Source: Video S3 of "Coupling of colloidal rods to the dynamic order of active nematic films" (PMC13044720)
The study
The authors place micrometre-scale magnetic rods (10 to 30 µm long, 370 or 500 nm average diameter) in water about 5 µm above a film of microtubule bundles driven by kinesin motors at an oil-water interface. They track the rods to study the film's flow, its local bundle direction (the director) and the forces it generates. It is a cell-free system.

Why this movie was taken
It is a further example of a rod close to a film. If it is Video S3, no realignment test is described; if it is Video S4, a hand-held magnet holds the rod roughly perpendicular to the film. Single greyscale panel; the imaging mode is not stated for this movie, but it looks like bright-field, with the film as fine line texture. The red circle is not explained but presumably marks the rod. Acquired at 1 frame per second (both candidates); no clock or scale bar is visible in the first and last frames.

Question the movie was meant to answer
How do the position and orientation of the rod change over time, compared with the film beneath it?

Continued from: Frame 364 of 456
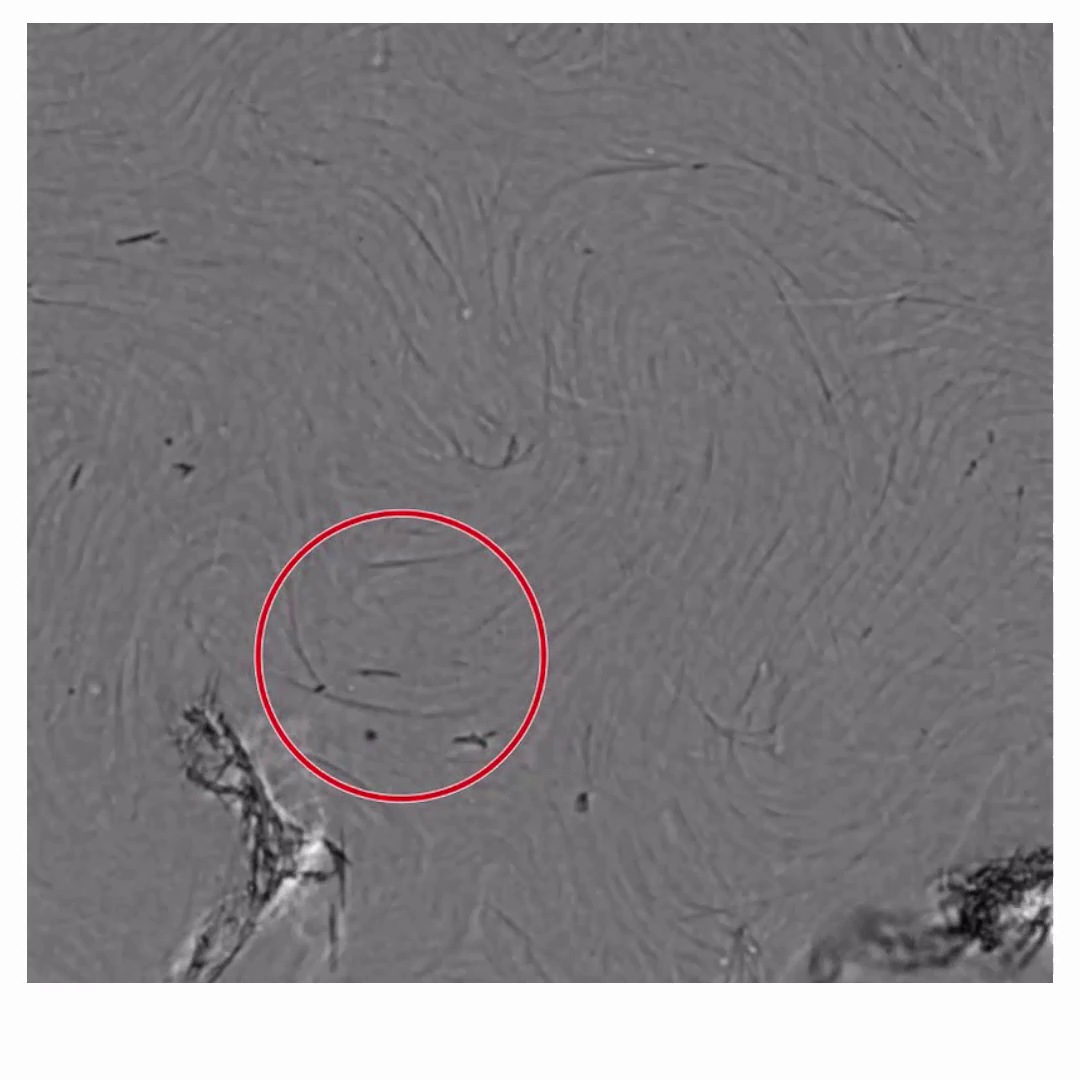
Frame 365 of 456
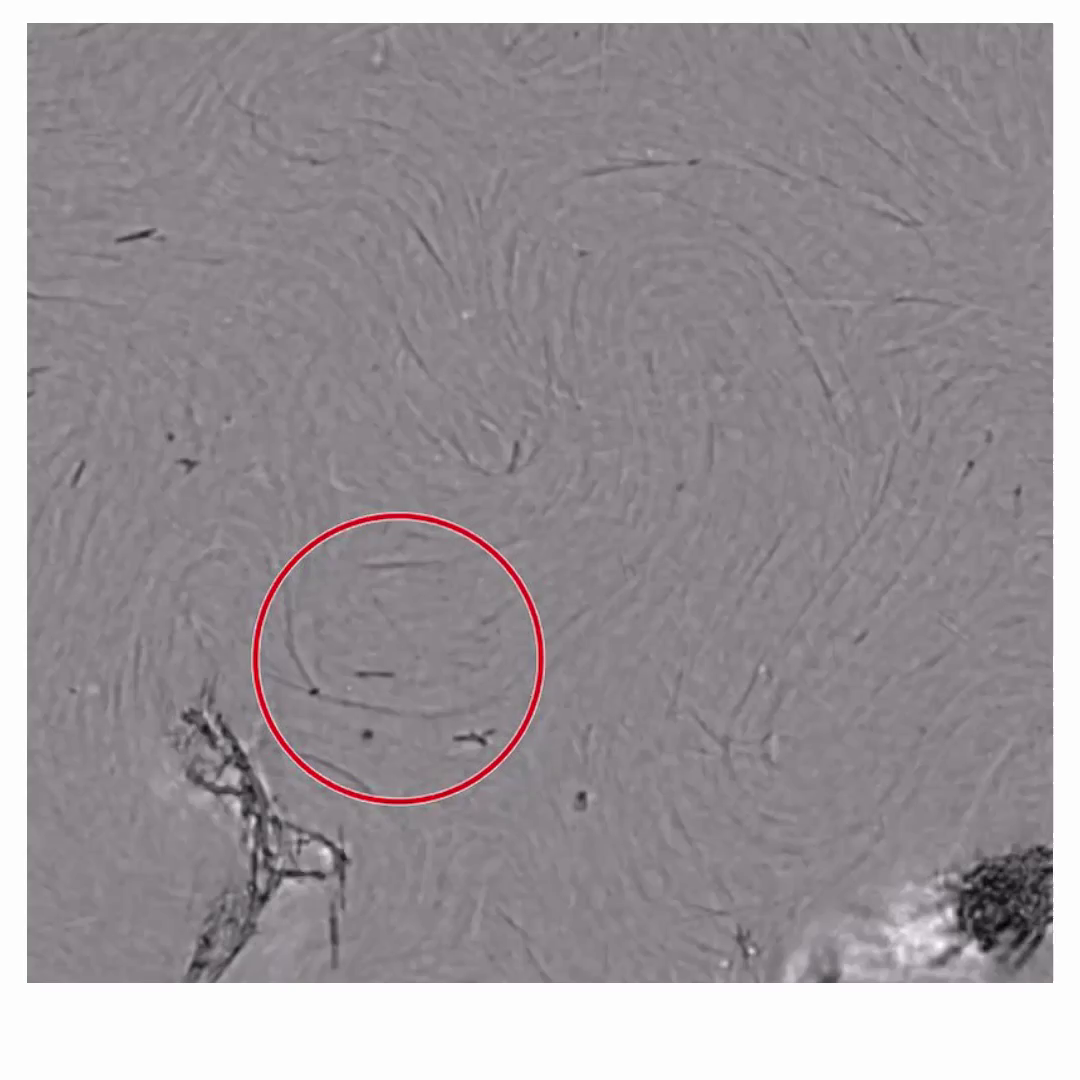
The film continues its slow flow, and the rod hardly changes in this single second: it moves about a tenth of its length, now mostly along its axis. It may be a few degrees further counterclockwise, lying almost level, but the focus or illumination also changes between these frames, so so small a turn is not secure evidence of renewed reorientation. The rod remains roughly parallel to the shallow strands above and below it, which fits both extension and director alignment.

The dense mass in the far corner switches from blurred dark to partly bright, while the bundle pattern keeps its layout. That is best read as a change of focus acting on thick material, not as sudden remodelling by motors; it suggests this mass extends out of the film's plane. The hairpin of bundles advances only slightly toward the rod, too little to test whether it drives the compression proposed earlier.

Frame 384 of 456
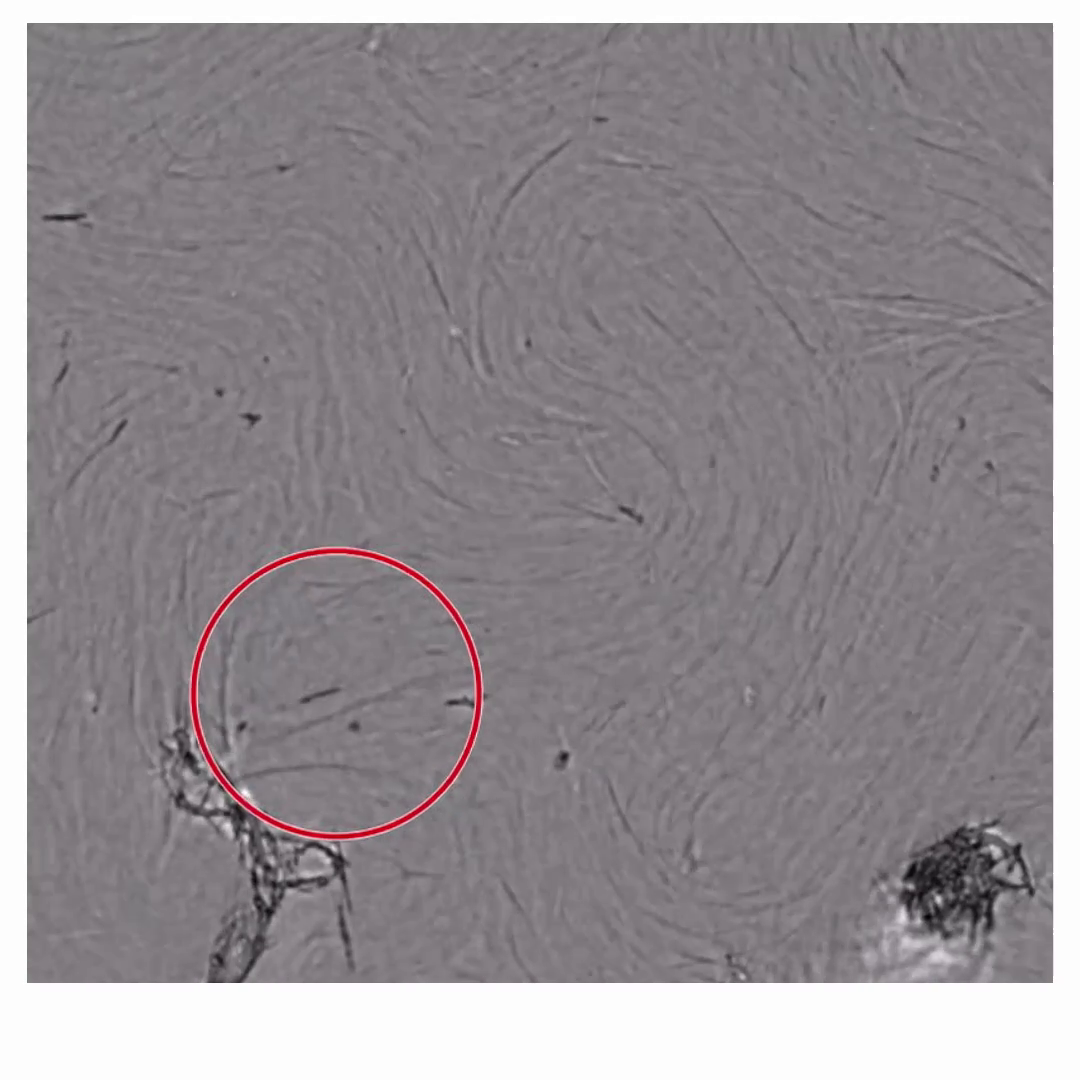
The film is again rotating the rod while drawing it lengthwise toward the slow-moving dense mass. The rod turns about 20° counterclockwise in roughly 15 s, only some 5–7° in the first 8 s and faster afterward, while travelling roughly 1.5 rod lengths in a direction that ends nearly parallel to its axis.

Shear and extension probably act together. The round particle and branched fragment below the rod circle it counterclockwise, the particle coming about a quarter closer. A dark speck ahead of the rod instead moves about a third farther away, along a line that turns only slightly and ends within several degrees of the rod's axis. The long strand beneath rotates about 30° the same way and ends close to parallel with the rod, and bundles all around it come to within a few degrees, so director alignment fits equally well.

Another dark rod turns about 15° clockwise, again against uniform steering. The hairpin veers away from the rod, so my suggestion that it drove the compression now looks doubtful.

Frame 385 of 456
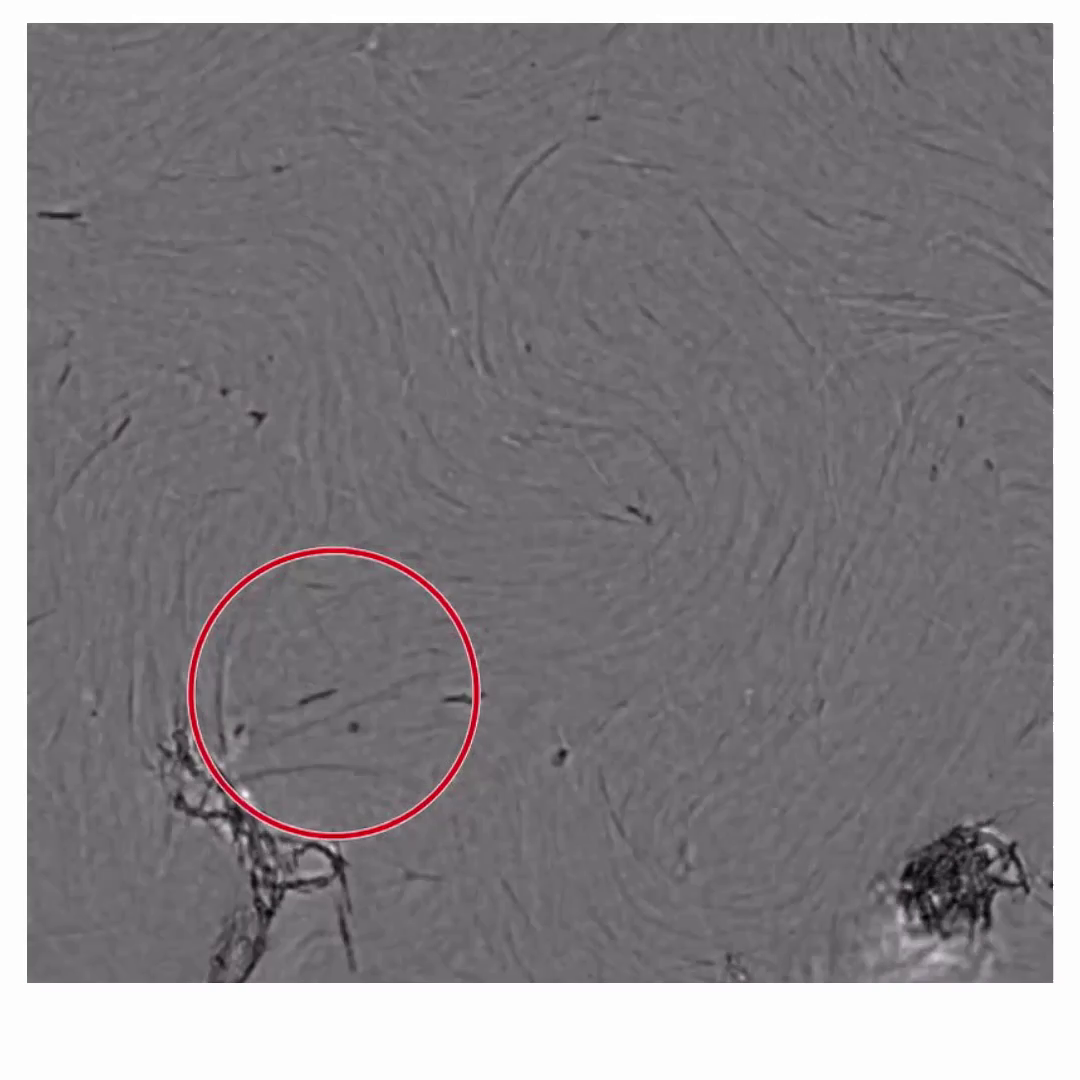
The film goes on carrying the rod slowly toward the dense mass, but one second is too short to show a new response. The rod advances less than a tenth of its length, roughly along its axis, and may steepen a few degrees counterclockwise. That would fit the turn already under way, but overall brightness drops between these frames, so so small an angle is not secure evidence.

The flow stays uneven: the round particle below the rod barely moves, the speck ahead drifts a little in the rod's direction, and a dark fragment well outside the circle travels about twice as far as the rod, the opposite way. These differences rule out a simple shift of the field. The long strand beneath stays close to parallel with the rod, so shear, extension and director alignment remain unseparated. The weaker bundle contrast across the whole film, with its layout unchanged, is an imaging change rather than lost order.

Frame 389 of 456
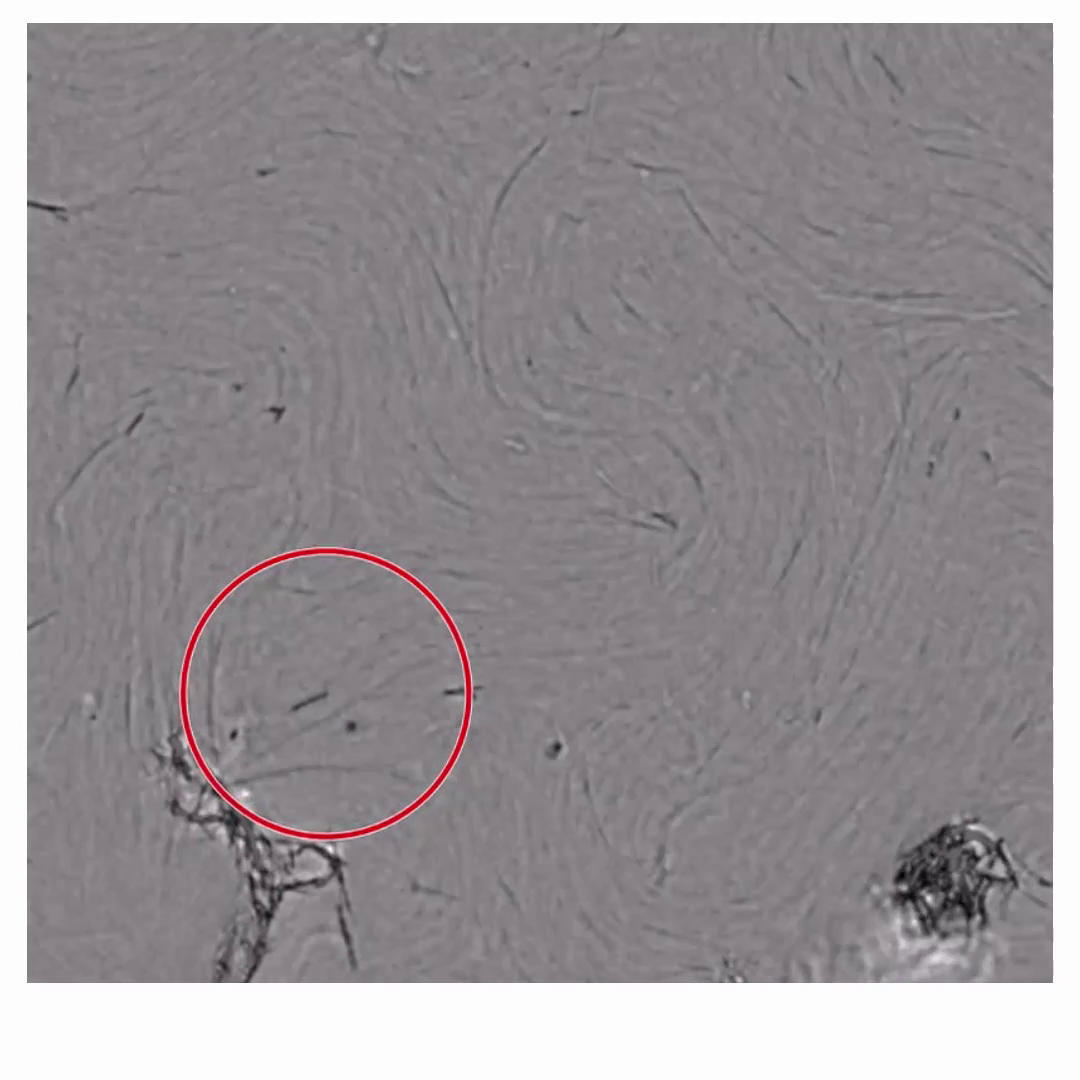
The film goes on shearing the rod toward the dense mass, and the counterclockwise turn that one second could not confirm now looks real: the rod steepens by about 5° in roughly 3 s, while sliding about a fifth of its length roughly along its axis.

Shear seems to matter more than stretching here. The round particle below the rod hardly moves while the rod passes it, and the line joining them swings several degrees counterclockwise, as expected where one layer slides past another. The speck ahead keeps nearly the same distance from the rod, so the extension seen there earlier has paused or become too weak to detect. The long strand beneath stays close to parallel with the rod, leaving director alignment possible.

Elsewhere in the field, another dark rod turns about 10–15° clockwise, again unlike a uniform magnetic response if both are magnetic. The hairpin of bundles also travels about three times as far as the circled rod, so active flow near the mass is comparatively slow, perhaps because the mass adds drag.

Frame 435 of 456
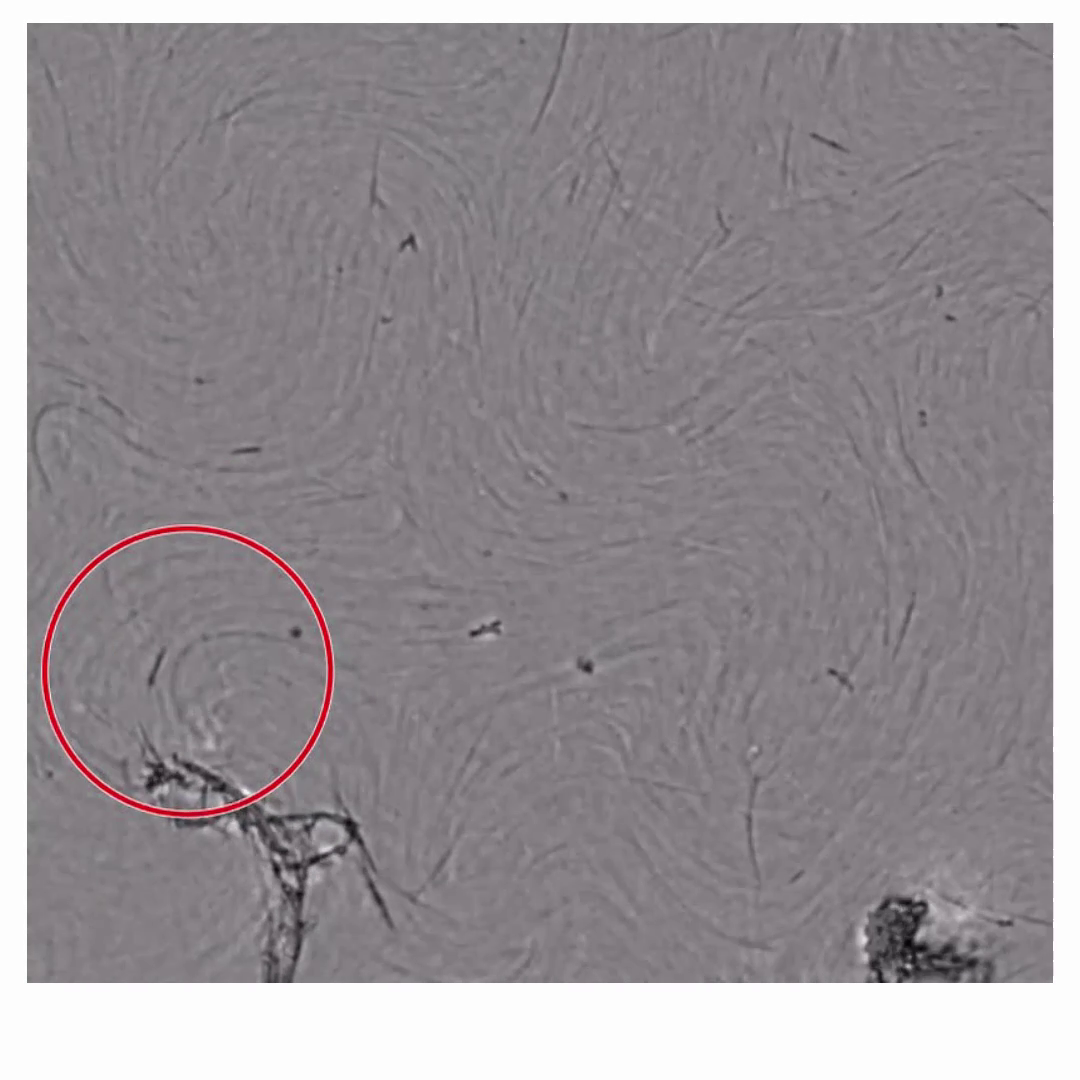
Bending flow now turns the rod strongly again: it rotates about 45° counterclockwise in roughly 36 s, slowly for the first 12 s, then at about 1.5°/s toward the end. The film carries it about four rod lengths past the dense mass, first along its axis and finally almost across it.

Stretching alone cannot explain this turn. The round particle circles the rod counterclockwise by a similar angle while their gap roughly triples, and the branched fragment's gap doubles, both along shallow lines from which the rod rotates away. Vorticity fits better, and the film texture around the rod also turns by a similar amount. The director fits too: the strand beside the rod curls into a nested arch, and bundles around the rod stay some 10–20° ahead of it through most of the turn, so the rod follows them with a lag. The arch advances on its convex side, probably as the head of a +1/2 defect, though no core is resolved.

Another dark rod turns about 45° clockwise, again unlike uniform magnetic steering. The mass folds at its upper end and shifts by up to about a rod length.

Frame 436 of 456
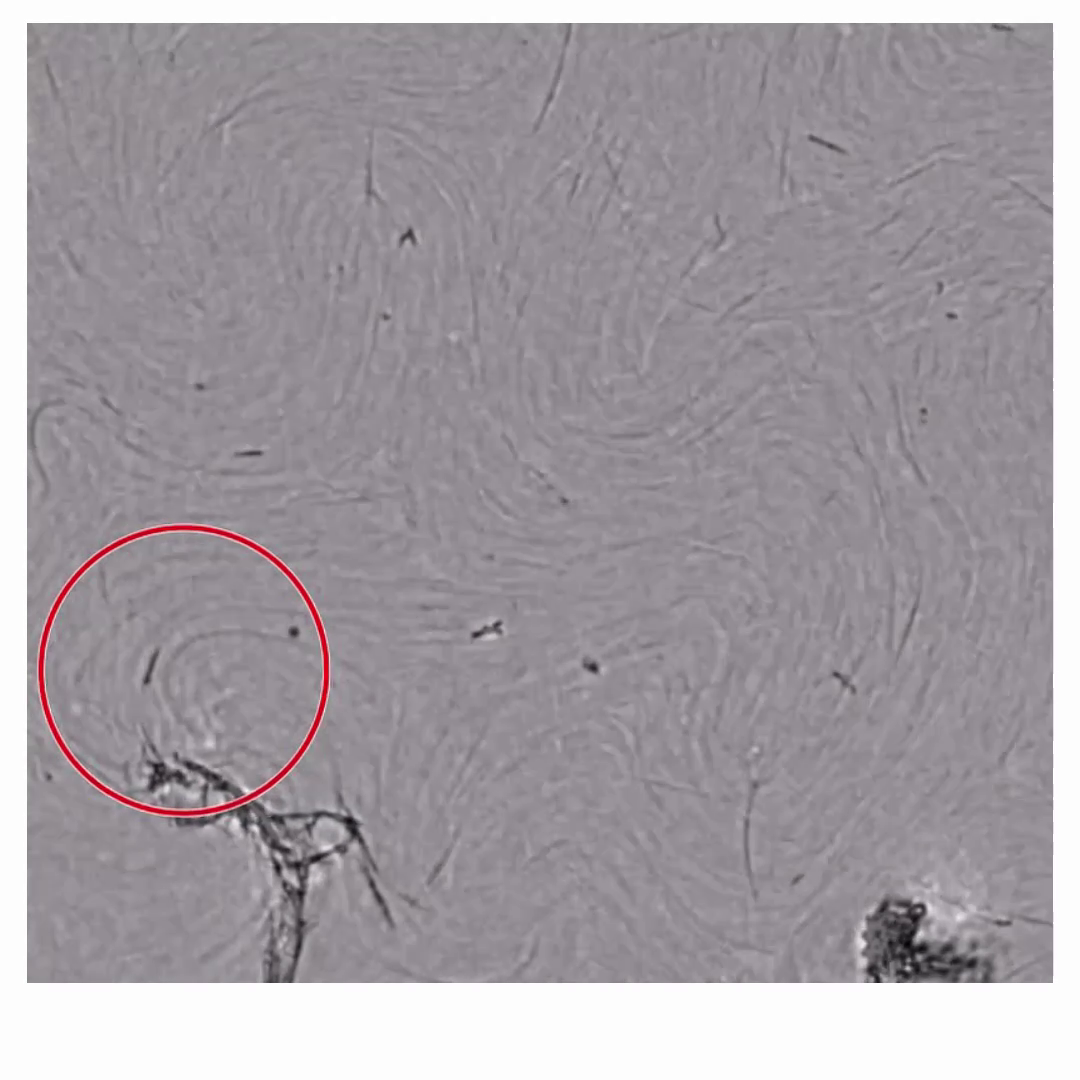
The film keeps pushing the rod sideways past the dense mass, but one second is too short to show a new response. The rod moves about a seventh of its length, almost across its axis, so it is still being carried rather than sliding along bundles. Any further counterclockwise turn is at most a couple of degrees. That would fit the recent rate of just over 1°/s, but it is not secure because overall brightness rises between these frames.

The side of the bundle arch nearest the rod shifts the same way by a similar amount and stays roughly parallel to it. Rod and arch are therefore probably carried by the same active flow, leaving vorticity and director alignment unseparated. The round particle barely moves, while the branched fragment and a dark particle farther away drift in the opposite direction, consistent with continued stretching between them and the rod. The dense mass does not visibly shift.

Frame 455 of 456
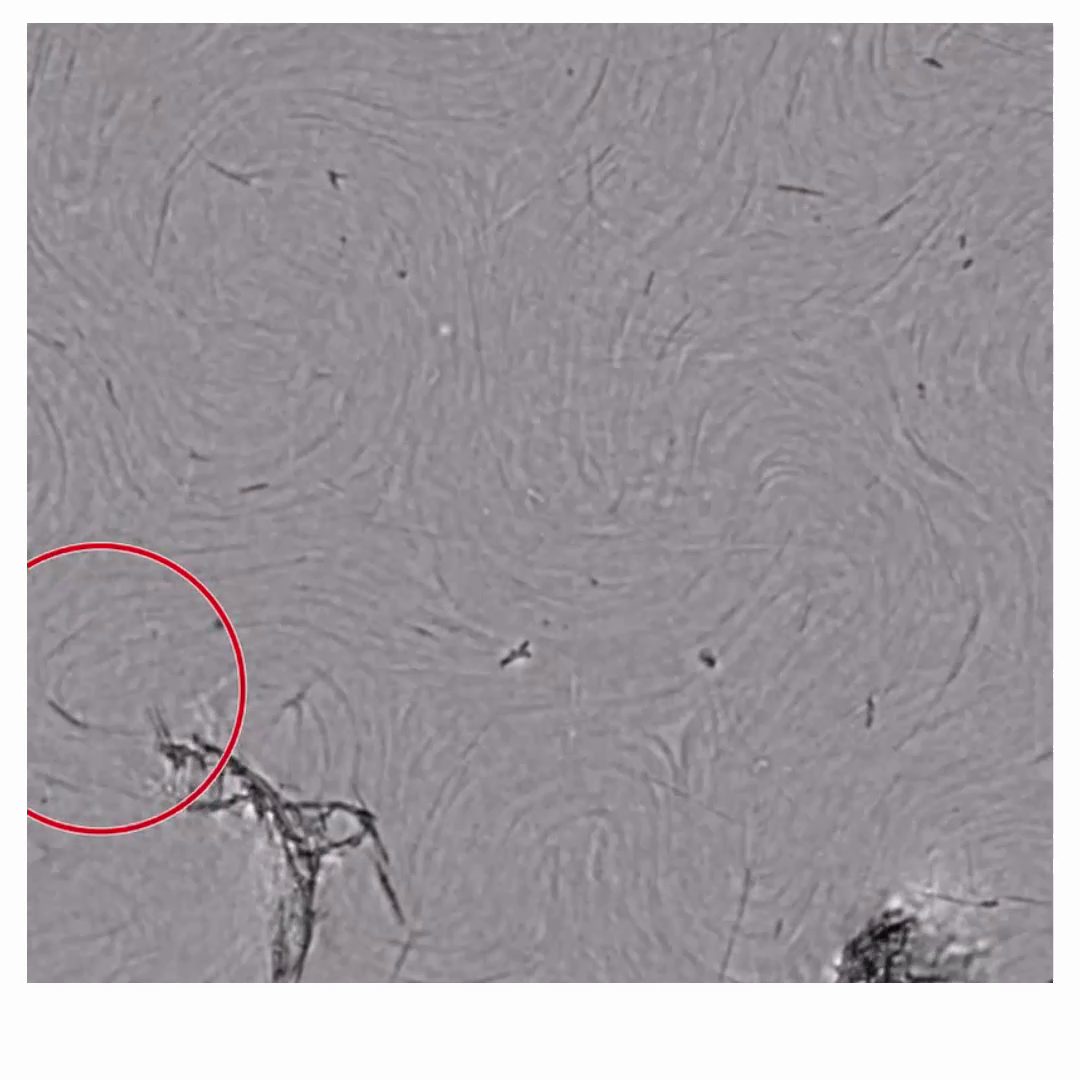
The film drives the rod's fastest sustained turn yet: about 70° counterclockwise in roughly 15 s, at about 3°/s for the first half and about double that afterward. The flow carries it some 2.5 rod lengths, mostly across its axis, along a gently counterclockwise path.

Shear has the right sense for this, because the rod moves one way while the dense mass beneath shifts slightly the other. The line to the round particle swings only about 17°, however, and the wider film texture turns by a similarly small amount, so rotation across the larger region cannot account for the whole turn. The rod also passes around the head of the advancing bundle arch, from one flank to the other, staying roughly tangent, and a faint strand finally continues its line toward the mass. Tight director curvature at a probable +1/2 defect head therefore fits well, although strong local vorticity could do the same and contact is unresolved.

Two other dark rods turn just 15° or so counterclockwise, while a cross-shaped object turns nearly 50° clockwise. Steering still looks local to the film rather than set by one uniform field.

